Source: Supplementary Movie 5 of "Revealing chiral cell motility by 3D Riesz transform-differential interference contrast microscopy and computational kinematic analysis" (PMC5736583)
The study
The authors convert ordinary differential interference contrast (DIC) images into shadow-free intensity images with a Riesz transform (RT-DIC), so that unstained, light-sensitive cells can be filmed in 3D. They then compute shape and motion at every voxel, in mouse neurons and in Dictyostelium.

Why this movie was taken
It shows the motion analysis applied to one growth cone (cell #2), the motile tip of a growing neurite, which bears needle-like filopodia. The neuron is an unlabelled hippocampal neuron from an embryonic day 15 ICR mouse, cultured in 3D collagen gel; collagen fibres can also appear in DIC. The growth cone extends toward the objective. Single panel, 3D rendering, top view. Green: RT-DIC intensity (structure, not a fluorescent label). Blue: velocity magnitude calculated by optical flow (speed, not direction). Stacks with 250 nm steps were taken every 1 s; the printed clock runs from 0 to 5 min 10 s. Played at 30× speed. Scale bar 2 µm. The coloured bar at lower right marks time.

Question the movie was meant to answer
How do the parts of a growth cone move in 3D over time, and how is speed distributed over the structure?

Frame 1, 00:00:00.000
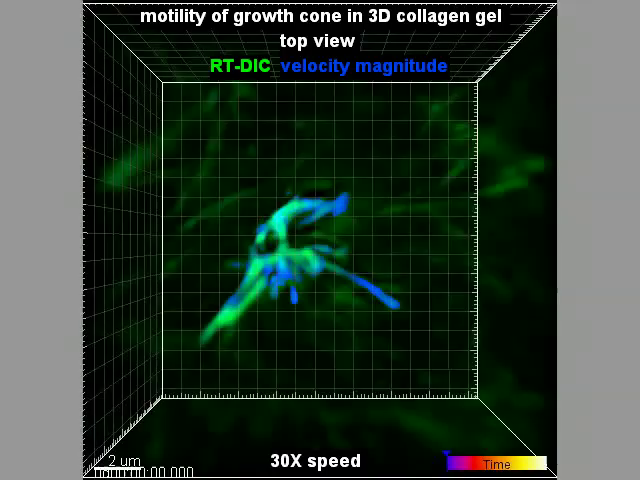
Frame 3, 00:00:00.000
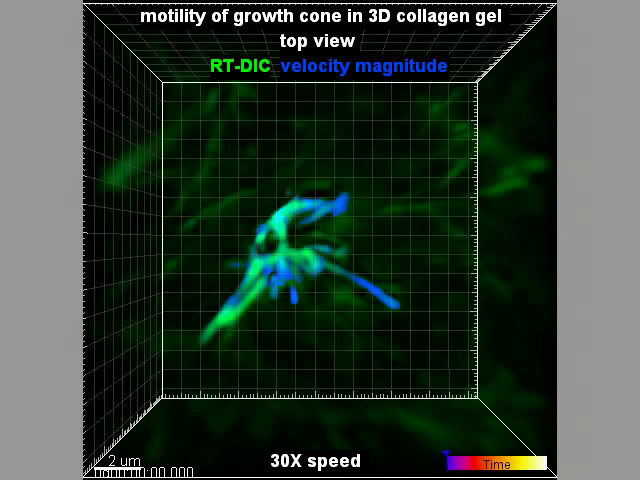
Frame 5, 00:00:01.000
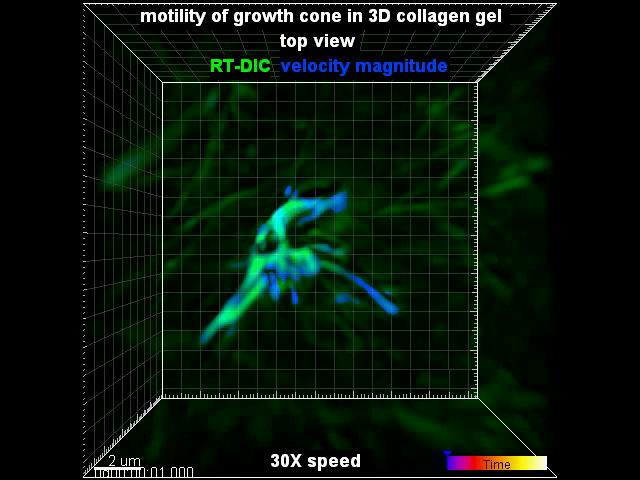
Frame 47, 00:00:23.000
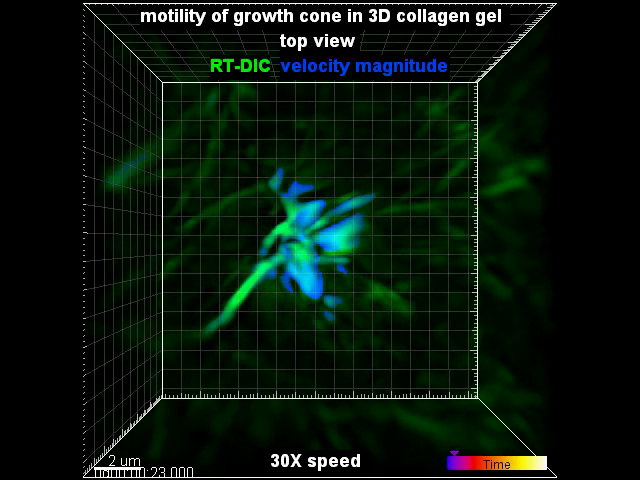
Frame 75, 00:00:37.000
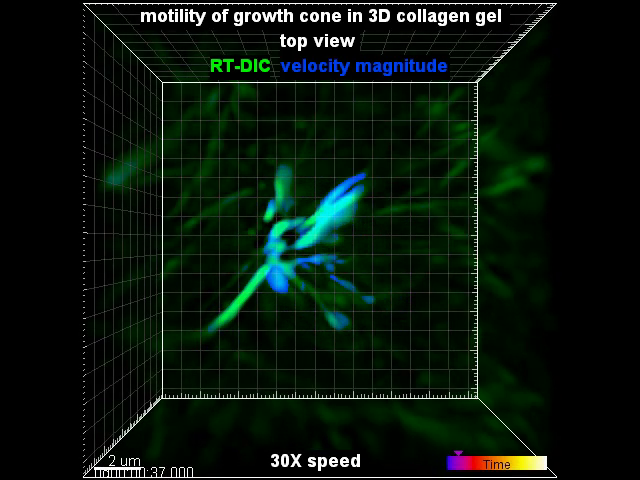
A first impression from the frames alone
Two arms on opposite sides of the cone sweep in the same rotational sense during the first minute, suggesting chiral rotation of the growth cone. Seen: the slender arm above the original long filopodium keeps much of its reach but turns steadily counter-clockwise in this top view. By eye, its heading from the core goes from about 30 degrees above horizontal at 0:35 to about 50 at 0:46 and nearly 70 at 1:02. Over the same minute the thick process, on the far side of the core, also turns counter-clockwise by roughly 20 degrees while shortening. The notes describe these as separate swings, or as an end that is nearly fixed. The same sense on opposite sides means rotation about the cone's axis; sideways drift would move both arms the same way in translation. Established knowledge: autonomous right-screw rotation of filopodia, involving myosin V, has been reported for hippocampal growth cones, and a right screw advancing toward the viewer looks counter-clockwise. Inference: this cone may show that handedness in unlabelled 3D data. Not every arm takes part: the upright finger and the straight filopodium barely turn.

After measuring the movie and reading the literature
Two growth-cone arms tilt alike, but separately
In one nerve growth cone two opposite arms tilt the same way within the first minute, but largely one after the other: one because its base slides sideways while its outer end stays put, the other because one of its branches swings, so this single event does not show the whole cone turning.

The decisive test, signed 3D rotation about the neurite axis in several cones, could not be run: every movie opened that bears on this event shows one cell, in projection. What follows is one event in one growth cone.

The reader proposed that this cone turns counter-clockwise (CCW), because arms on opposite sides of its core tilt the same way in the first minute. Both arms do tilt CCW, but neither does so steadily from the start. The upper-right arm is a sheet that splits at about 40-48 s; one branch swings from about 35 to nearly 80 deg while its sibling stays near 36 deg. The thick process keeps its axis at 47-51 deg until 38 s, then tilts to 68 deg by 62 s as it shortens.

The thick process tilts because its base moves. Its outer ridge stays within about 5 pixels while the base slides about 27 pixels left. Seen from a fixed core, its tip turns only 2 deg. The two tilts also fall mostly in different intervals: seen from the sliding core, the thick process turns 17 deg and the arm 3 deg between 38 and 50 s, then 1 and 11 deg by 58 s. A rigid turn would move both together.

Some measurements go against this reading. Flow about a fixed core has opposite signs on the two sides, which I first took as refuting rotation, but a control shows sideways motion alone produces that pattern and can hide rotation. With core motion removed, flow at 31-62 s is weakly CCW in all five sectors for three of four core tracks, +0.16 deg/s overall. A shared-translation fit gives +0.19 to +0.23, but with the arm's sector near zero. Over the full first minute only +0.03 to +0.08 remains, and one-minute blocks across the movie change sign. A brief weak turn is therefore not excluded, but sustained rotation of the cone is not supported.

Handedness itself is the paper's own result, for single filopodia: they rotate as right-handed screws while retracting, in this cell and across eight cones (Fig. 4, Supplementary Table 3). For cell #2 the orbital rate is 1.35 +/- 55 deg/s, too small a bias to read from one swing. A later paper reports the same sense in filopodia of other cell types, less biased without myosin V or X.

I put about 75% on a sliding core plus one swinging branch. Why the core slides, whether gel holds the outer end, and any role of myosin here are untested.

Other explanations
1. Brief coordinated CCW turn of the cone (about 10%). For: the weak core-relative CCW flow at 31-62 s in 5 of 5 sectors for three of four core tracks. Against: arm sector about zero or negative under the shared-translation fit and during the slide; tilts not simultaneous; sibling branch does not swing; near zero over 0-62 s; the shared-translation blocks over five minutes are +0.07, -0.01, +0.03, -0.07, -0.10.

2. Single filopodia turning as right-handed screws about their own bases, as the paper reports (about 30% as a contribution to the swinging branch). For: cell #2 mean orbital rate +1.35 deg/s; rough red/blue pixel ratio in Movie 6 of 1.10 for 0-62 s. Against: s.d. 54.95 deg/s; ratio 0.92 in the next 62 s.

3. Succession of branches rather than one arm (about 40% as a contribution). For: the split and multiple peaks. Against: the steep peak is continuous at 2-s sampling.

4. Depth change alone (about 10%). For: more upright in backside view. Against: the base moves in the image plane.

5. Stage or gel drift (under 3%): background fibres stay.

6. Mirrored display (under 5%): raw DIC of Movie 2 and Fig. 2b match the Fig. 3b top view by eye. A camera flip cannot be excluded.

Contributions overlap, so these do not sum to 100.

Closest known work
PMC5736583 (source; opened in passages and figures) is nearest: same cell and handedness, measured per voxel about filopodial axes in 8 cones. Differs: no rotation of the cone as a unit.

PMC8960877 (2022; opened in passages): of 68 filopodial tips in non-neuronal cells on glass or in collagen, 51% turned CCW seen from the tip, 9% clockwise, 40% unclear; less biased with myosin V or X silenced; notes the same sense in growth cones. Differs: cell type, single filopodia.

Tamada et al. 2010 (J Cell Biol) was not returned by a title search and not opened; known only through citations in these two papers.

Left as new: only the description of one base-slide-and-branch-swing event, which is ordinary growth-cone motility.

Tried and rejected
My first reading, that opposite-signed flow about a fixed core refutes rotation, was withdrawn: a shift-only control gives the same signs. Also set aside: phase-correlation drift (the static grid probably locks it); an optical-flow run with no output; Movie 6 red/blue counts, only rough because of projection and compression; Movie 7, too dense to read individual tracks.

